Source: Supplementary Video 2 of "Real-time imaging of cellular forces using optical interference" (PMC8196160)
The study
The authors develop wavelength-alternating resonant pressure microscopy (WARP). Cells grow on a soft elastic layer between two semi-transparent gold mirrors; forces from the cells deform the top mirror. Reflection images taken at two alternating wavelengths are converted, by fringe counting and a lookup table, into a map of local surface displacement.

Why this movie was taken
It is a live demonstration on unlabelled, untreated NIH-3T3 mouse fibroblasts, seeded on an uncoated gold-topped chip (apparent stiffness about 5 kPa) and incubated overnight. Left: phase contrast. Right: synchronised displacement map of the same field, computed during acquisition; the colour bar runs from -300 (black) through 0 (orange) to 300 (white), presumably in nm. Both were taken at 10.5 fps; playback speed is not stated and no clock is printed. Scale bar 20 µm. The stage is moved by hand or motor across the culture, so whole-field shifts are not cell migration. Horizontal streaks in the map are processing errors from missed fringes, which the operator corrects by adjusting background subtraction.

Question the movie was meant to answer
When the chip is mapped live, where is its surface displaced relative to each cell, in which direction and by how much?

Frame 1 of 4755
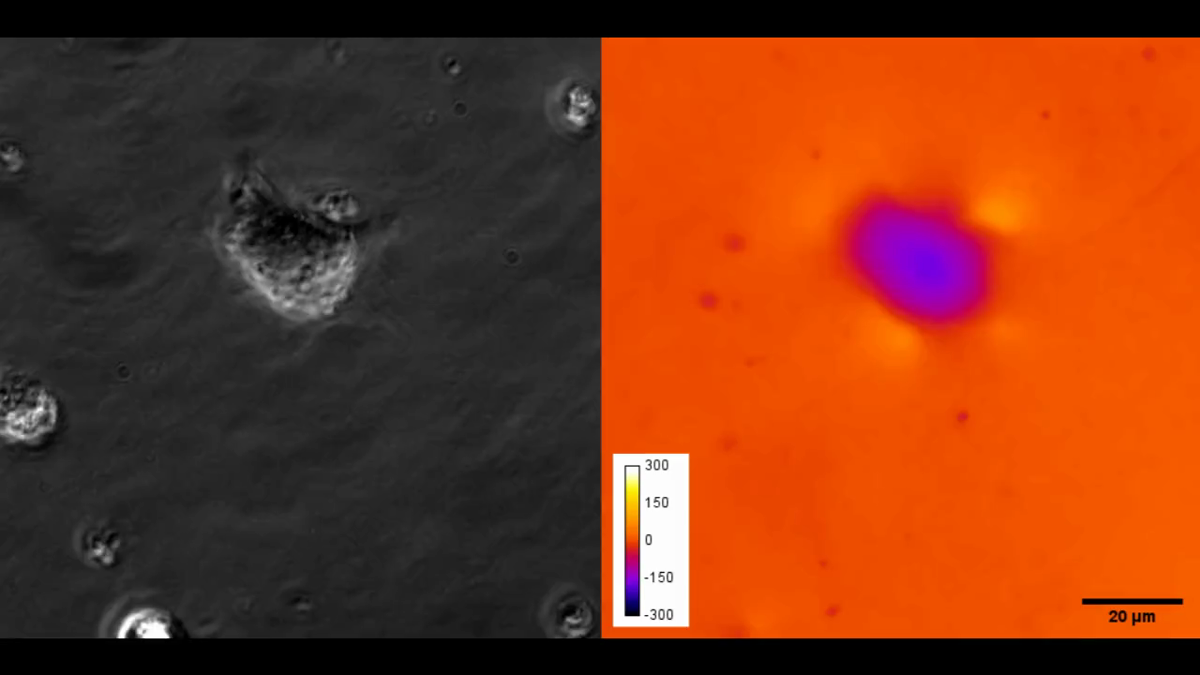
A fibroblast grips its substrate through integrin-based focal adhesions, and myosin II contracts the actin cables that link them. In other 3T3 cells, on hydrogels, this inward pull twists the substrate at each adhesion, lifting it on the outer side and pressing it down on the inner side (PMC10799850). On gold-coated chips, the same inward pull may also bow the stiff film down beneath the body (PMC12643016), so a central dent need not mean that the nucleus pushes. WARP maps how far the surface sinks or rises beneath these untreated 3T3 cells; it reports displacement rather than force or the proteins responsible.

The central cell is anchored and under tension, though compact and poorly spread for a fibroblast, perhaps because the gold carries no matrix coating. The surface sinks beneath its body in one smooth oval about 25-30 µm long, deepest near the middle at roughly -165 (presumably nm). Discrete patches rise by some tens of nm on opposite flanks, with a fainter one on a third side. Such localised lifting suits contractile adhesion sites; an elastic layer bulging around a dent could contribute, but should give a more even rim.

The small, bright, rounded bodies nearby leave little or no comparable dent, so they are probably debris or dead or loosely attached cells that exert little force. One frame cannot show whether the pattern is steady.

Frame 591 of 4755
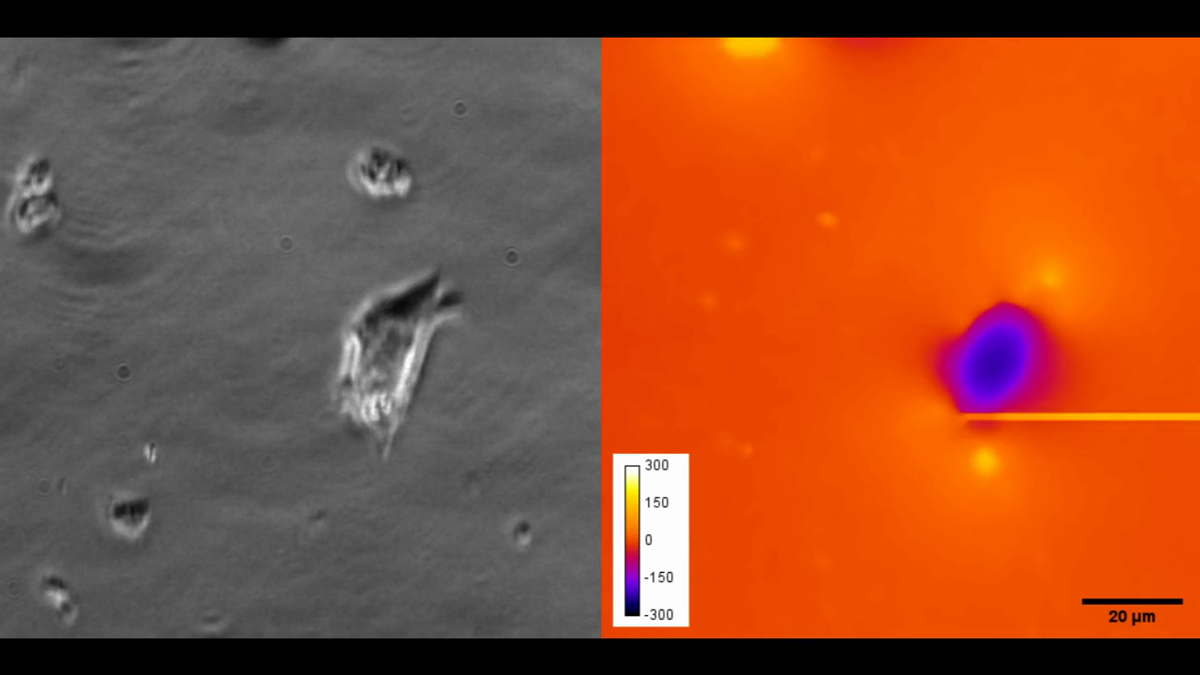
The stage has moved to another fibroblast, so the change since the last note is a difference between cells, not one cell's response. This cell is more polarised and angular, stretched between two narrow tips about 35-40 µm apart. Its map supports the contractile-adhesion reading: the surface rises in compact spots, by roughly 100 and 140, almost exactly at those tips, and sinks to about -215 beneath the body between them. Actomyosin running tip to tip and hauling both ends inward would tilt the film up at the ends and bow it down in the middle; the cables are inferred, not seen. A bulging elastic rim would not concentrate at the tips. The streak beside the dent is a fringe error.

Cells passed on the way varied: a smooth oval one made a shallower dent, near -120, and a bright rounded one a narrow dent of its own, so roundness alone does not mean a cell exerts no force. The rounded body above this cell still leaves none.

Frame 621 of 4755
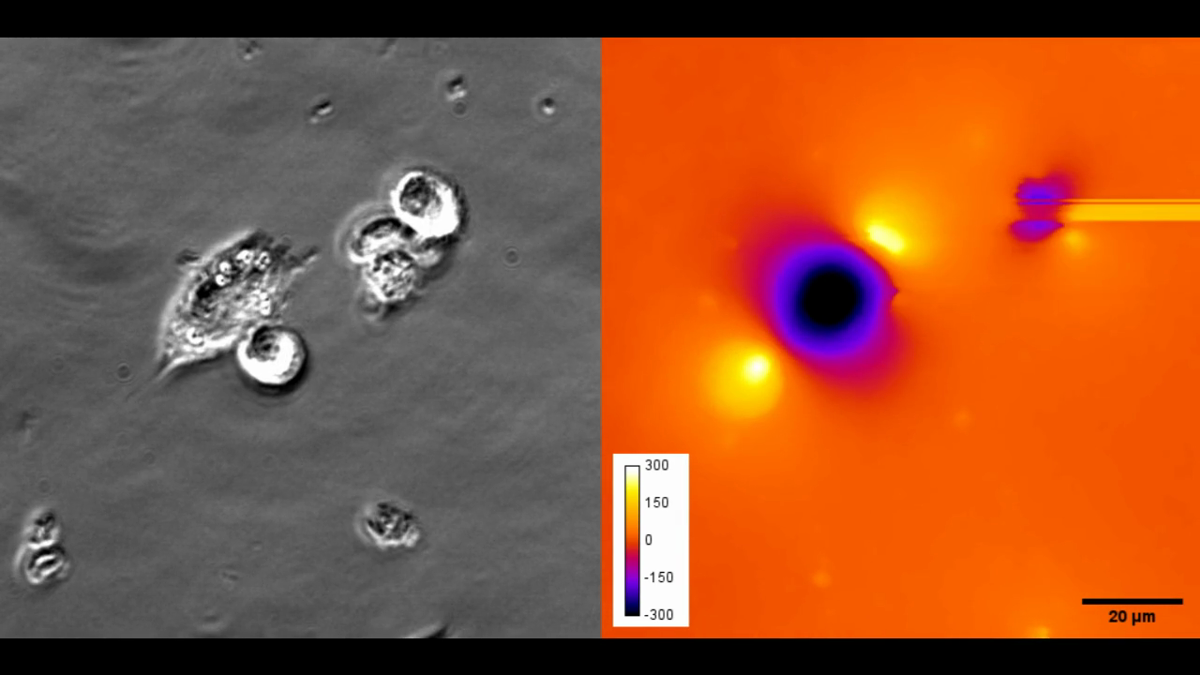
This fibroblast, newly brought into view by the stage, pulls on its substrate far harder than the last, though with the same layout. Its body sinks the surface past -300, where the scale saturates and hides the true depth, while both ends lift it by roughly 200-300. The lifts sit about 37 µm apart, close to the previous cell's spacing, so span alone does not explain the difference; stronger myosin II contraction or better-anchored adhesions probably does. Pull and push are both larger, as expected if the same tensed cables drive them. One lift peaks at the tapered tip; the other is elongated along the blunter, ragged end, perhaps where several adhesions share the load. The pattern travels with the cell and looks stable over this brief pass.

The bright round cell touching its flank adds no separate dent, but a similar one in the nearby clump presses in by at least 150, with a faint lift beside it. Rounded cells therefore differ in mechanical coupling, although a fringe error crosses that dent.

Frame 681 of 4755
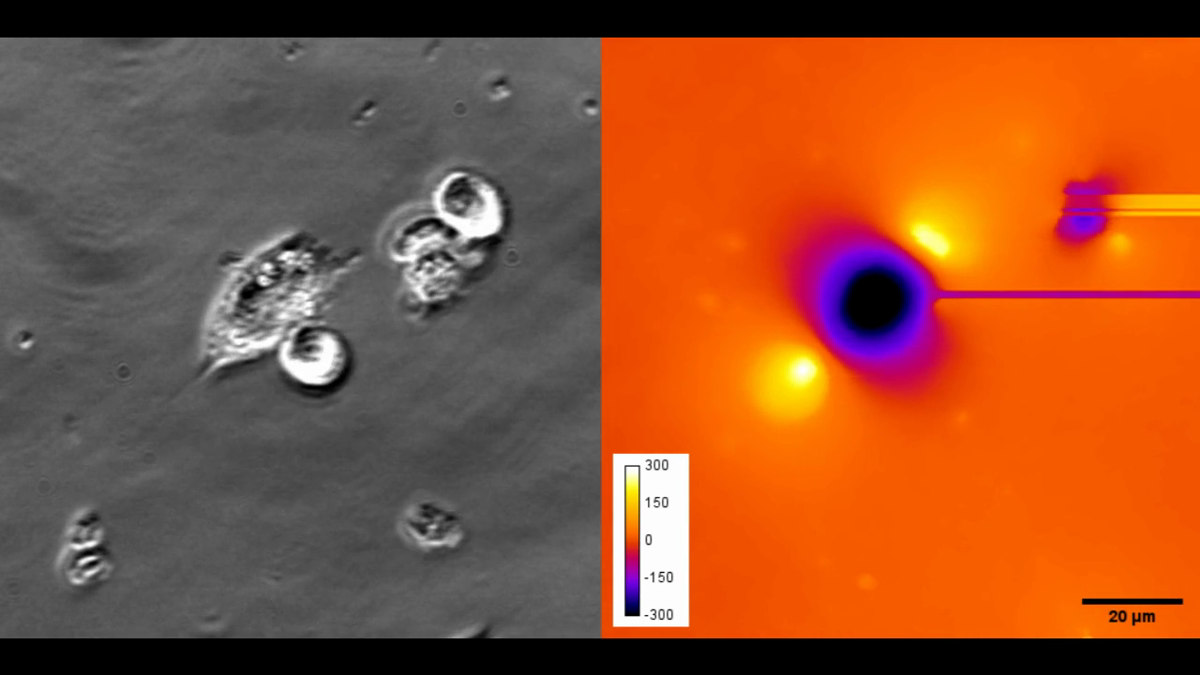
The fibroblast holds its strong pull-and-push pattern essentially unchanged over this interval, about 6 s if every acquired frame is shown. Its saturated central dent and two end lifts, still about 36-37 µm apart, travel together as the stage carries the cell roughly 9 µm. The surface deformation is therefore tied to the cell rather than to a fixed defect in the optics.

Steady displacement does not mean an idle cell. In other fibroblasts, individual myosin heads bind and release actin in well under a second, but large ensembles keep cable tension nearly constant, while focal adhesions usually remodel over minutes. That probably explains the stable lifts here, although the clipped scale could hide slow changes at the dent's deepest point.

The dent under the neighbouring clump changes shape and apparent depth abruptly, but only because fringe errors cross it. Its downward sign and the small lift beside it persist, which still supports some mechanical coupling.

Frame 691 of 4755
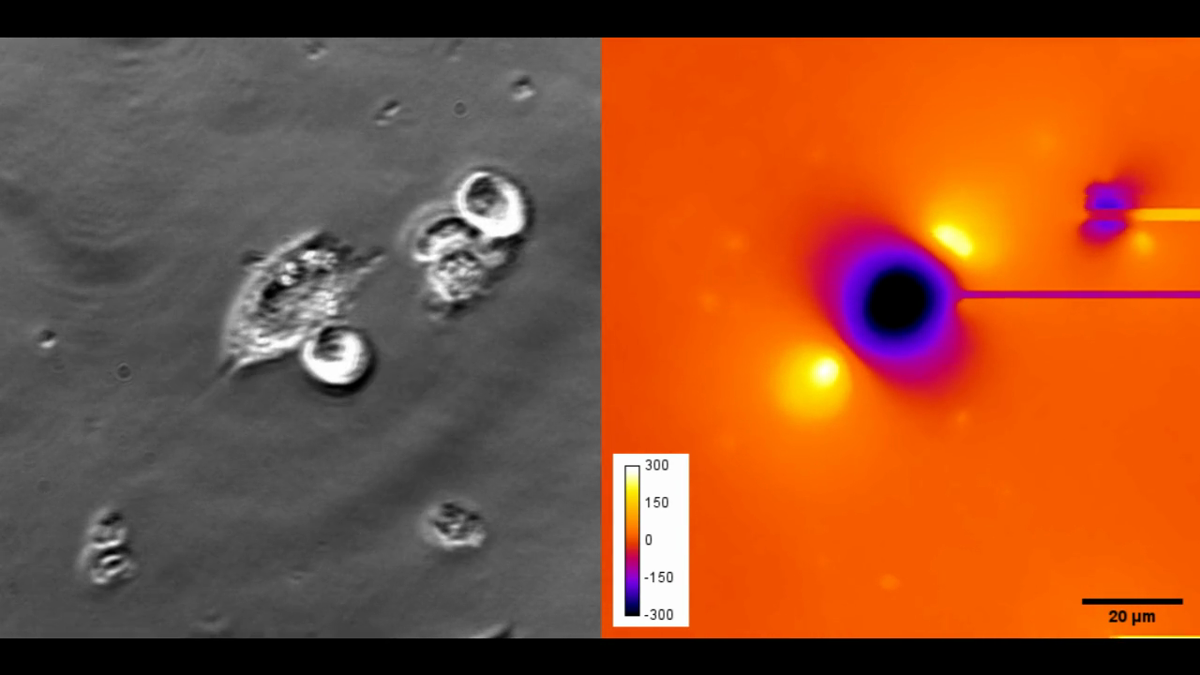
The fibroblast shows no visible change in pull or push over this interval, about 1 s if every acquired frame is shown. The stage carries it roughly 4.5 µm, and its saturated dent and both end lifts move along at the same 36-37 µm spacing. A second is long for single myosin heads but short for adhesion remodelling, so steady tension is expected.

The layout adds a detail: the dent is longer across the cell than along its pulling axis. The end lifts probably counteract the sinking along that axis, while the elastic layer slopes down freely on either side. One flank lies partly beneath the attached round cell, but the opposite, uncovered flank sinks about as far, so the round cell need not contribute. At the tapered end, the lift peaks near the tip and a weaker shoulder continues outward along a faint process, which may also be anchored.

The clump's dent changes only with its fringe error.

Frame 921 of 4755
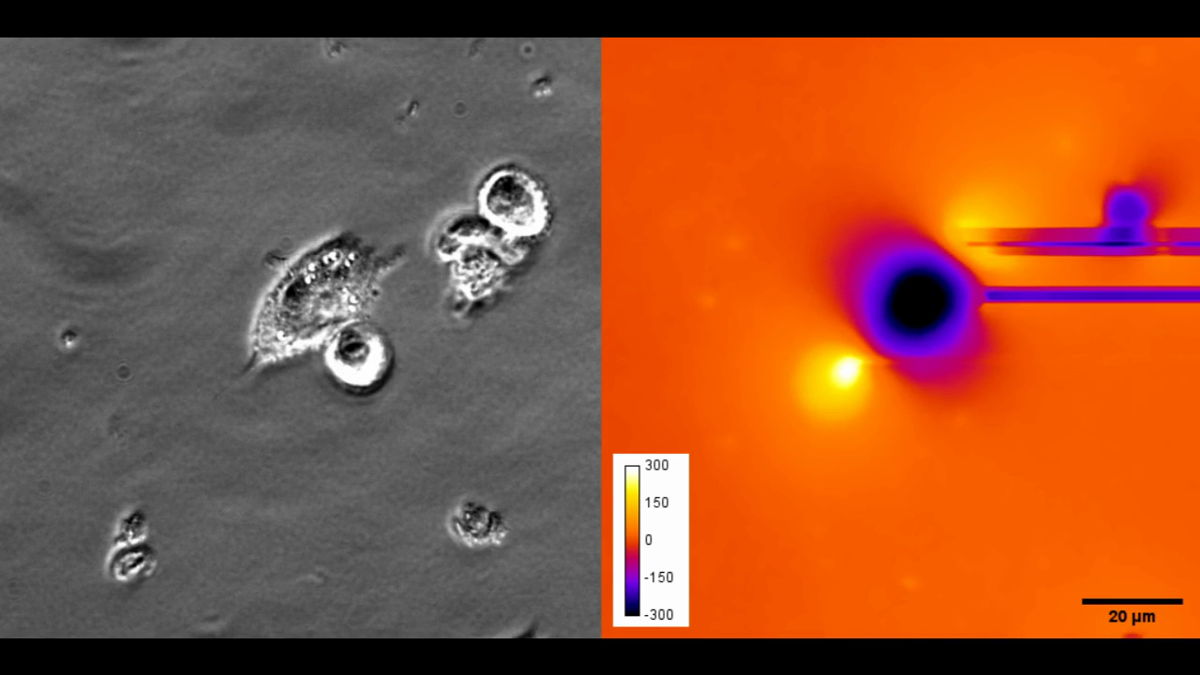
The fibroblast keeps its contractile pattern over about 22 s if every acquired frame is shown. Its saturated central dent and tapered-end lift hold their spacing while the stage carries the cell roughly 4-5 µm. The ragged-end lift now looks faded and cut off, but fringe errors cross it, and it was near full strength moments earlier whenever they cleared. The adhesions there have probably not let go. If they had, the cable would be expected to slacken and the opposite lift and dent to weaken too, yet neither does. The tapered tip's faint process also looks shorter, but the phase focus has changed and the lift there is steady, so retraction is not shown.

When the fringe errors cleared, the neighbouring clump showed one compact dent of roughly -150 to -200 beneath its bright round cell, with a small lift beside it. This round cell, unlike the one on the fibroblast's flank, is clearly coupled to the surface.

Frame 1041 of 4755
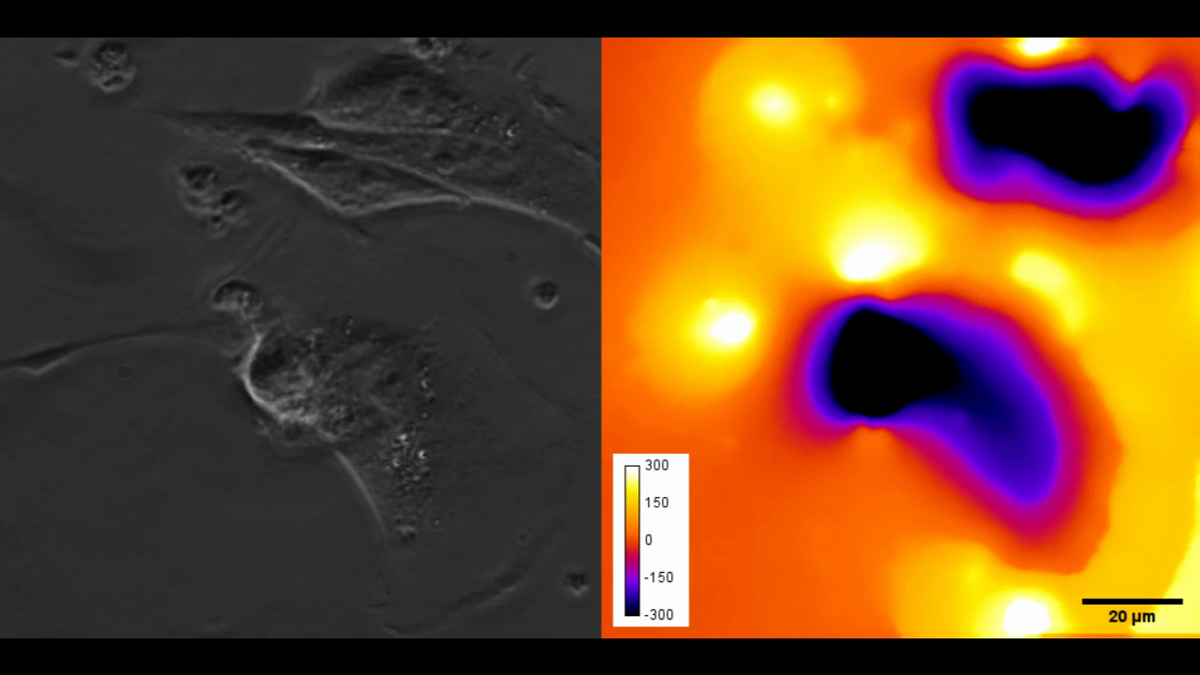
The previous fibroblast kept its grip: its ragged-end lift returned at strength once the fringe errors cleared, confirming that the fading was not adhesion release. The stage then passed a small cell that dented the surface by only about 80 and reached a group of well-spread fibroblasts.

These cells spread their pull over a larger area. The fan-shaped cell sinks the surface past -300 beneath its thick, probably nuclear, body, and a shallower, crescent-shaped dent continues under its granular interior. Strong lifts lie outside it, one about 30 µm from the body along a long thin process, which therefore appears to be anchored and bearing tension. Another lies beside faint parallel fibres next to the body. A third, elongated lift of about 250 follows a faint line well outside the granular interior, probably the edge of a thin, almost invisible lamella, so the fan reaches further than its thick part shows. The overlapping spindle cells share one merged, saturated dent, with a lift at their tapered tip, so individual contributions cannot be separated. Greater spreading probably supports more adhesions and longer actomyosin cables. The broad, sharp-edged rise beyond the fan may be partly a fringe error.

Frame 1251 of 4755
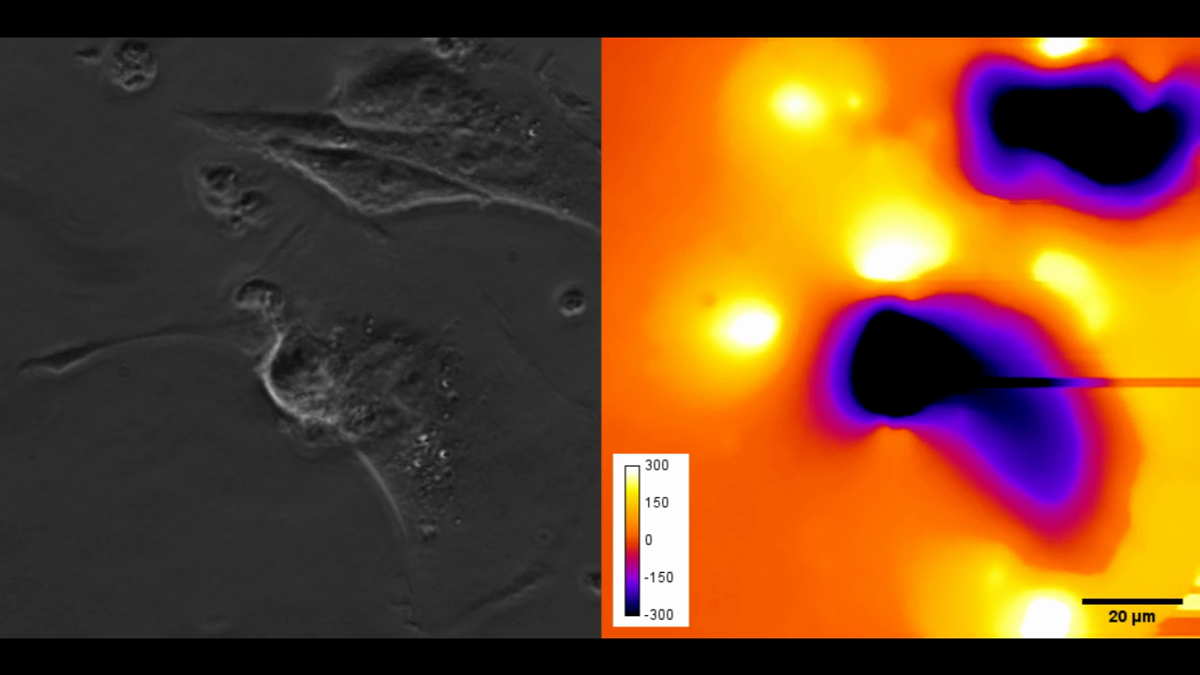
The fan-shaped and spindle fibroblasts hold steady tension over about 20 s if every acquired frame is shown. Their saturated dents and surrounding lifts keep their layout as the stage carries them out and back. At one point both dents widened while the lifts faded across the whole field, then recovered. Stronger contraction should deepen dents and raise lifts together, as it does in beating heart-muscle cells mapped by WARP, so this was a shift in the map's zero level, not a pulse of myosin activity.

More of the fan cell's long process is now visible, refining where it bears load. The lift sits partway along it, while the process continues roughly 25-30 µm outward through a small swelling to its thin end with no comparable lift. The main upward pull is therefore probably at an intermediate adhesion, and the outer stretch may be slack or only weakly attached. Pulling mostly sideways is a poorer explanation, since inward pull at an adhesion is itself expected to raise the surface on its outer side.

The sharp-edged border beyond the fan travels with the cells, but its outer side fluctuates with fringe errors, so its height remains unreliable.

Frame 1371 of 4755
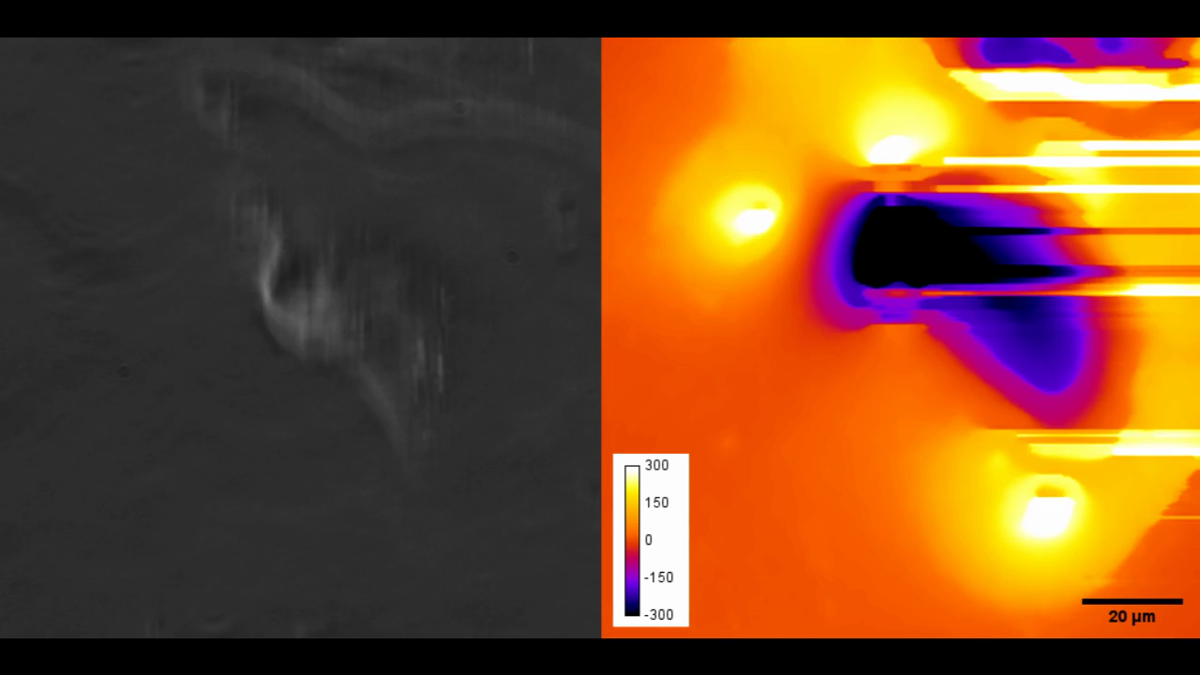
The fan-shaped and spindle fibroblasts show no visible change in tension over about 10 s if every acquired frame is shown. Their dents and lifts keep the same places and sizes while the stage rests, apart from one brief scrambling of the whole map, a fringe error that clears fully. Adhesions and cables are therefore probably holding a steady load.

The stage then carries the fan cell roughly 25 µm, blurring its phase image but exposing a compact lift of at least 300 beyond its tapered trailing corner. The fan cell thus has strong lifts on several sides of its dent, consistent with a tensed network anchored in several directions. The newly exposed one sits about 20 µm past the corner of the granular interior, near thin fibres and a faint curved margin that were visible before the blur. If that margin edges the cell's own thin lamella, the anchor is probably its own, though another cell may contribute. The pits now appearing in these lifts arose during fast motion and are probably fringe errors, not adhesion release. The earlier sharp border has broken into streaks, supporting an artefact.

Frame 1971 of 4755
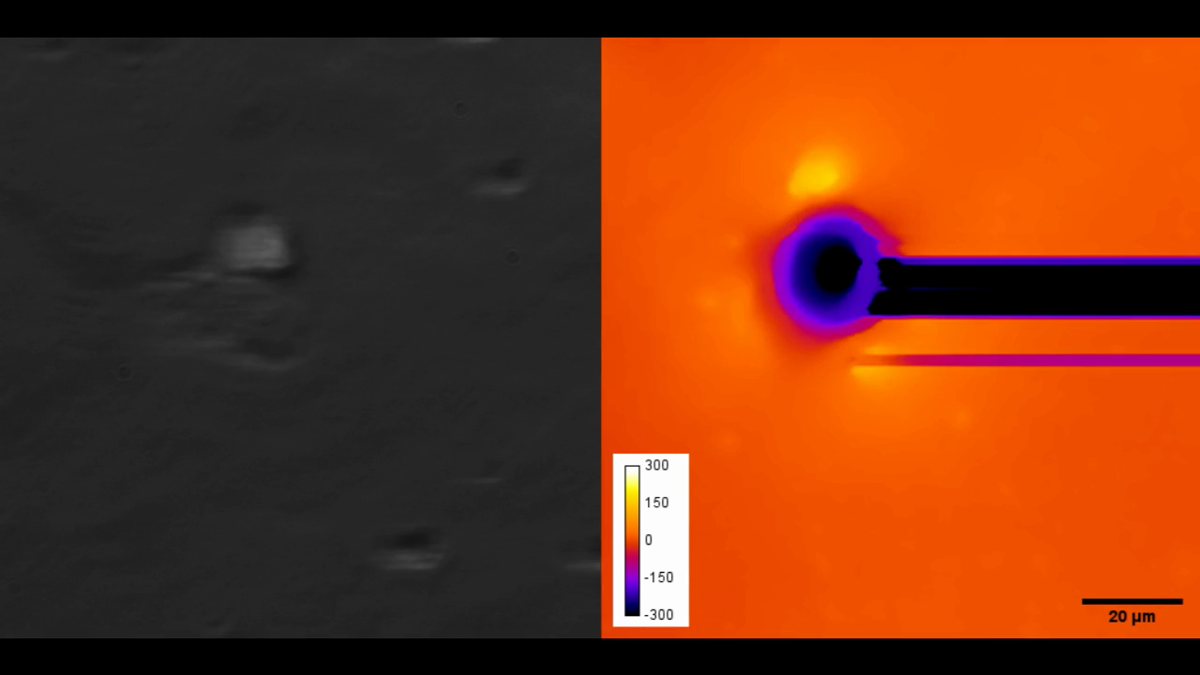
These fibroblasts again pull up at their margins and press down beneath the cell body. Between them, the stage crosses cell-sparse ground where the map is flat although small rounded bodies and debris lie there; these apply little measurable vertical load. The faint pinpoint rises there stay put while the cells move, so they belong to the optics and are not adhesions.

A diamond-shaped fibroblast lifts the surface by about 120-130 at its two tips, roughly 45 µm apart, and sinks it by about 200 between them. It repeats the layout of the angular cell noted earlier, but its pulling axis lies nearly at right angles to that cell's; a moving stage does not rotate cells, so it is almost certainly a different one, with a similar two-ended pull.

The current cell, with a bright rounded body and a thin ragged fan, sinks a nearly circular area past -300 beside the body. The clearest lift lies beyond the body, with weaker ones near the fan's margins, suggesting cables anchored in several directions rather than along one axis. The dent's brief collapse into flat rings and its return were missed fringes, not relaxation and renewed contraction.

